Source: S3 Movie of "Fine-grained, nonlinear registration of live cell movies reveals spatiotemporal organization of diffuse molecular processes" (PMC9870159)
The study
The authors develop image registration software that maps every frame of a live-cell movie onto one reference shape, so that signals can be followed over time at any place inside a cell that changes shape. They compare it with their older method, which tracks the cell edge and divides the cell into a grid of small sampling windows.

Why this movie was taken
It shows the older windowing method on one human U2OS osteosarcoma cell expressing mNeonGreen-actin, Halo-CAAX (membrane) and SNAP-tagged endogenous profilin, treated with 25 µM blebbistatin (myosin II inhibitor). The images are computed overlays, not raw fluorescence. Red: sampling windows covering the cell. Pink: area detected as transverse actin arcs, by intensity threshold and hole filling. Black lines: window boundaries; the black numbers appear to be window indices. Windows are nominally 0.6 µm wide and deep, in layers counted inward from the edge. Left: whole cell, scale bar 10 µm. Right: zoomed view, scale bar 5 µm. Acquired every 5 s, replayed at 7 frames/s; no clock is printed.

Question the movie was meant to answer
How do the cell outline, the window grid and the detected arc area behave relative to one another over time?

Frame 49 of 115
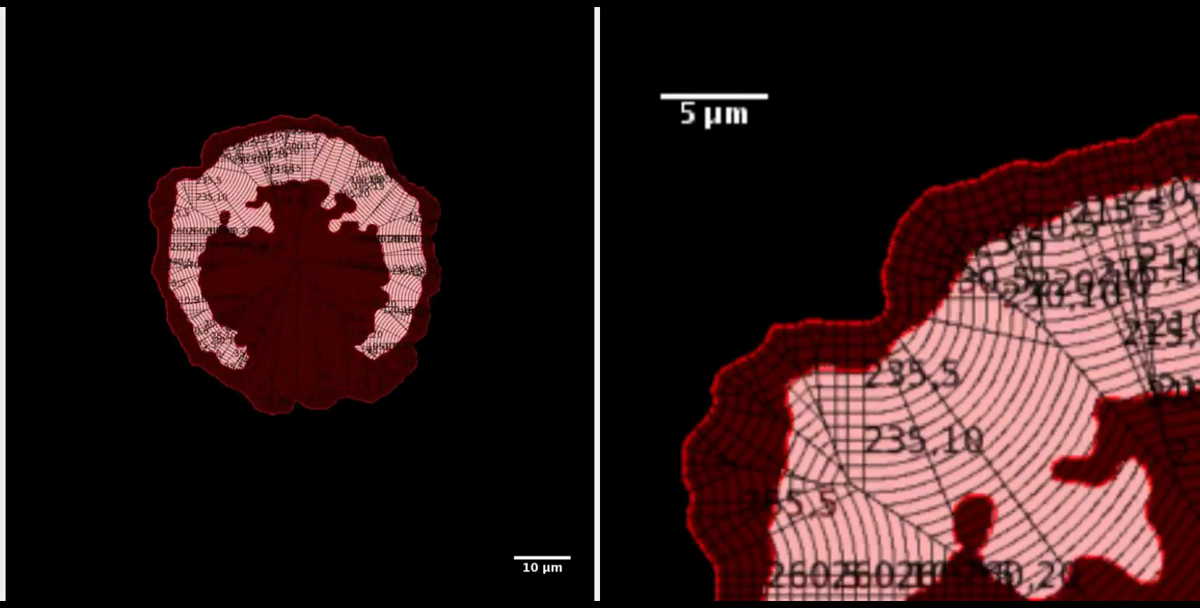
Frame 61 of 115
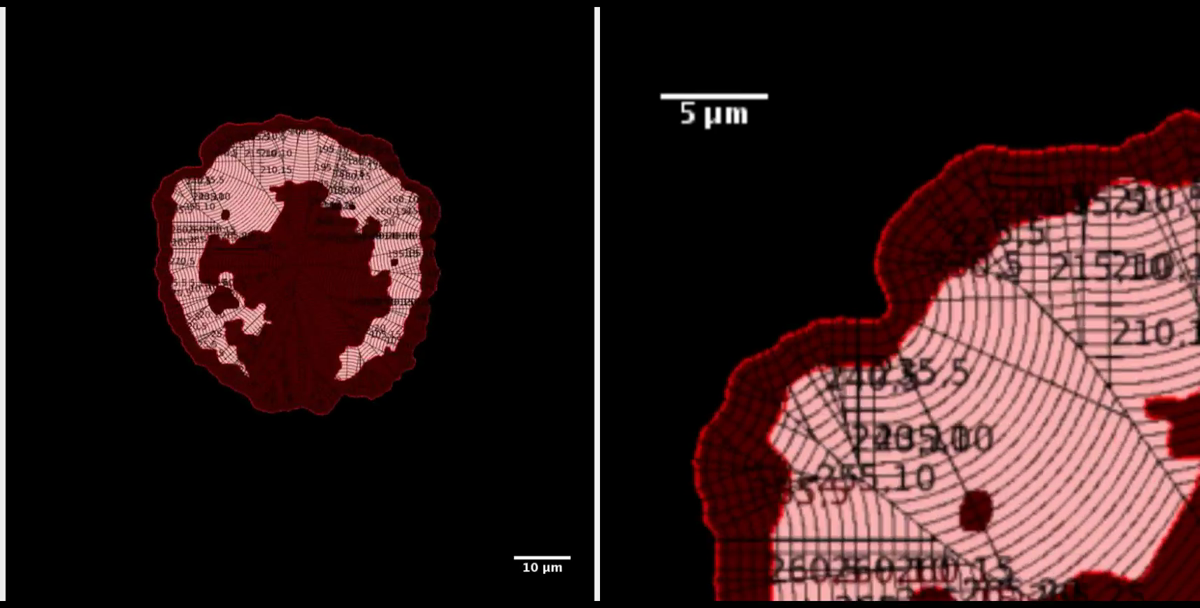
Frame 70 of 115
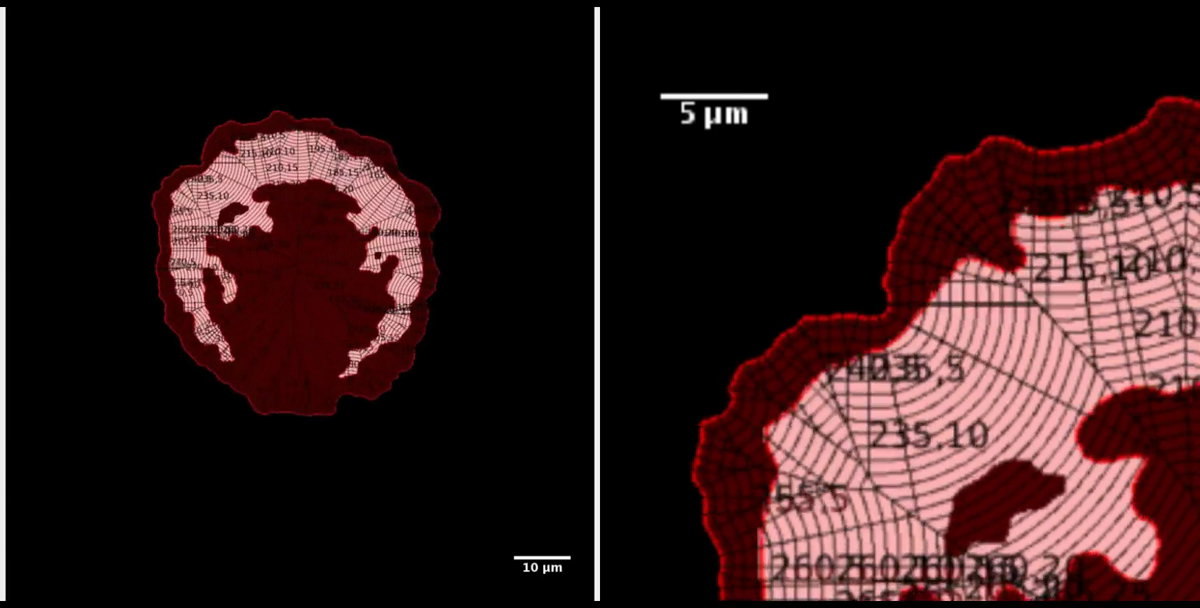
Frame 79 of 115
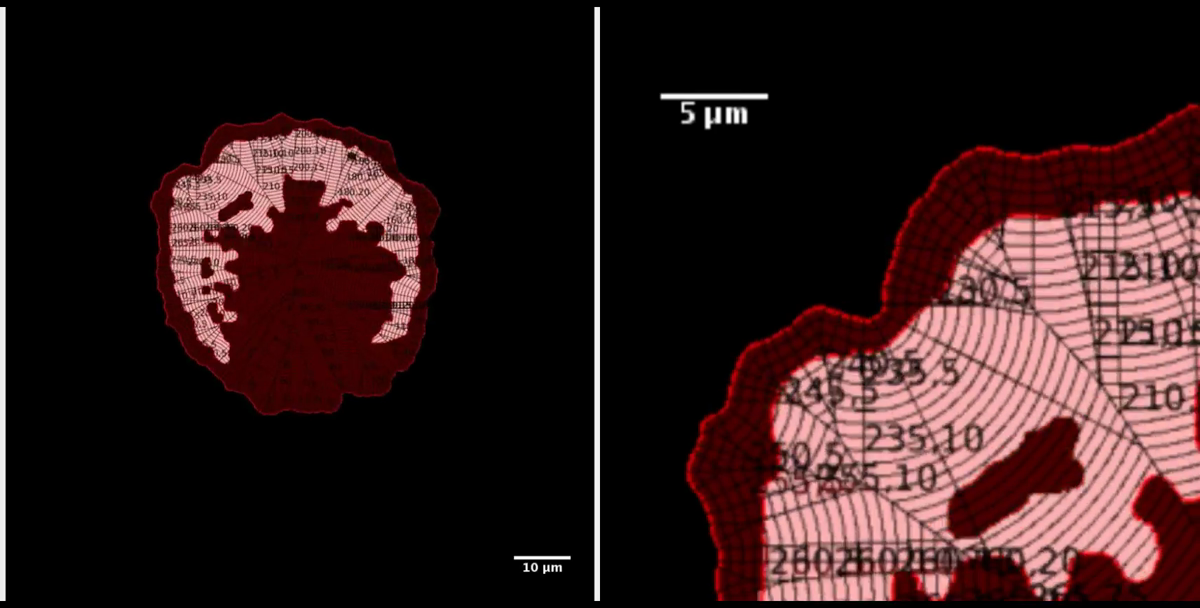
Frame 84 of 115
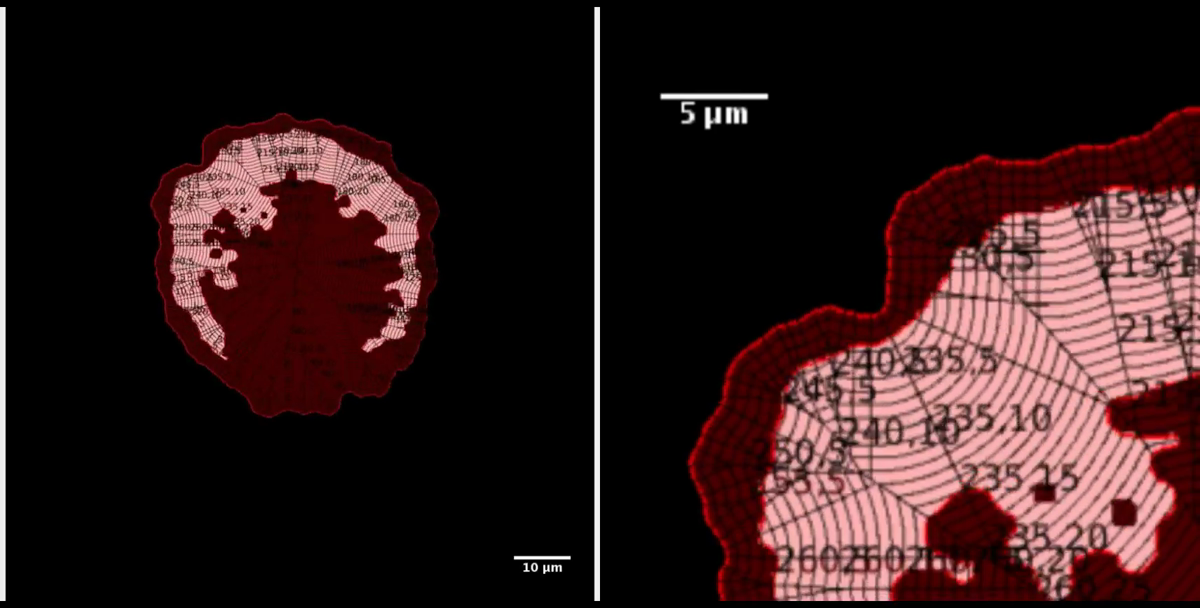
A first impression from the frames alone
A closed arc ring opens on one side and becomes a lasting horseshoe. Seen: the belt is continuous until about 4 min, drops out at the lower margin for one frame, returns, then is mostly missing from about 5 min; the upper belt persists. The notes report raw actin from the companion movie fading smoothly at the lower margin, with the upper ring staying bright. Established: uniform bleaching alone would not remove the contrast of one side, and cells can break symmetry by redistributing actomyosin. Inference: a nearly radially symmetric cell may be polarising its lamellar actin, possibly because residual contractility or crosslinking is lost unevenly under blebbistatin. Uneven illumination or focus tilt remains possible.

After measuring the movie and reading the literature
Fading actin ring opens at its faintest side
In one cell treated with a myosin blocker, the dense actin ring near the edge fades all the way round but somewhat more at its lower side, and a brightness cut-off makes this slow fade look like a ring that suddenly snaps open.

Not testable here: whether blebbistatin is the cause, whether a second cell does the same, and whether membrane or profilin changes in parallel. Everything below is one cell.

Spread U2OS cells carry a belt of transverse actin arcs behind a thin lamellipodium. S3 paints this belt pink. The first reader saw the ring open below and become a horseshoe, and suspected polarisation.

The opening is there. The ring is complete in frames 1-48, loses 60° of its lower margin in frame 49, recovers, and is open in 53 of 55 frames from frame 61, ending 110-155° wide.

The pink, however, is a mask. S6 shows remapped actin of what appears to be the same cell, and there the change is gradual. The belt dims in 24 of 24 sectors, by 12-28%, while the interior changes by only -6 to +2%. That argues against plain bleaching, illumination drift or tilt, without settling it. Lower-belt contrast falls from 40 grey levels to 3; upper from 55 to 26.

Two things open the bottom. It was dimmest at the start: gap time follows starting brightness (Spearman -0.83) better than fractional loss (0.39), and several right-hand sectors lose as much without opening. It also loses more. In the added test, fading the starting pattern equally everywhere reproduced 18 of 22 lower-gap frames from the earliest baseline but only 7 of 22 from frames 15-30, and real gaps were wider in 11-18 of 19 late frames. Uniform fading is therefore not enough. The lower/upper ratio falls from 0.92 to 0.82, though unsteadily (0.88, 0.97, then 0.81).

The abruptness comes from processing. The mask is one connected piece in 114 of 115 frames, so a broken bridge can delete a whole arc at once. That rule is inferred; the paper states only threshold and hole filling. Other thresholds gave a flickering gap or no lasting gap.

Is it polarising? Undecided. The lower edge advances a little, but the upper edge advanced more, and the lower lamellipodium's widening reverses at the end. 

The source paper already covers the event: Fig 3e says arcs begin to dissolve towards symmetry breaking, and Fig 3f plots lasting loss around windows 40-120, including the lower-margin numbers. Bundle loss under this drug is known (PMC3396643). The other cell (S1, S7) is already one-sided at its first frame.

Verdict: a true observation of the mask; in actin, a slow and moderately uneven arc dissolution, already plotted by the authors. Low interest.

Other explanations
1. Early polarisation, lower margin becoming the front (about 40%; compatible with the main account as its real part). For: excess lower loss; the lower lamellipodium reads 18, then about 31 px, and the lower edge goes from 146 to 153 px while left goes 144 to 147 and right returns to 146. Against: the upper edge moved further (140 to 153 px, mostly early); lower width falls back to 23 px in the last frames, and it is measured only where mask remains; net cell movement is slight; the authors call this a less motile, spreading cell. 0 of 1 cells is shown to polarise within this movie.
2. Focus tilt or uneven illumination (about 12%). Against: the lower interior is stable (125 to 122) while the lower belt loses 24%. For: the outermost lower margin dims too (86 to 70), but so does the upper (104 to 75). No membrane or profilin time course for this cell was available; Fig 2c, apparently this cell, is only a two-time overlay.
3. Bleaching alone (about 5%). Belt falls 21%, median cell about 9%, interior about 3%, and the loss is unequal; an unknown camera offset and display scaling weaken the comparison.
4. Registration artefact (under 5%). The S3 overlay, which uses edge tracking in the original movie, shows the same opening.

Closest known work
PMC9870159 (source, opened) is nearest: same movie, states arc dissolution towards symmetry breaking and plots where arcs go missing (Fig 3f). Left as new: only an angular measurement of actin in one cell and the point that thresholding sharpens the opening.
PMC3396643 (opened by keyword): blebbistatin disassembles actin bundles in spreading REF52 fibroblasts. Same drug and loss of bundles; differs in cell type, dose (75-100 µM), and no one-sided ring opening in the passages read.
PMC13630322 (opened by keyword): model in which a uniform contractile network polarises, network left at the rear; theory, no drug.
PMC5863766: abstract only; rear- versus front-driven symmetry breaking by guidance cues.
Lomakin et al. 2015 (the source's ref 39): not read; the id I tried, PMC4628555, is not in the open collection. The source cites it for blebbistatin-induced symmetry breaking.

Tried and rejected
Uniform fading as a full explanation: rejected by a check (7 or 18 of 22 lower-gap frames reproduced at threshold 140, depending on baseline; 2 or 10 of 18 at threshold 135; 16 or 27 against 25 at threshold 145). Otsu and median-scaled thresholds with all pieces kept gave no lasting gap. Aligning S3 with S6 gave a flat correlation (0.58-0.61 for lags 0 to 30), so no exact timing is claimed. Membrane in S1 is no clean control: there the membrane itself becomes one-sided (270° sector 134 to 103, 135° sector 142 to 180), so one-sided membrane would not by itself refute polarisation. A check failed on an import. Literature searches found no closer report.

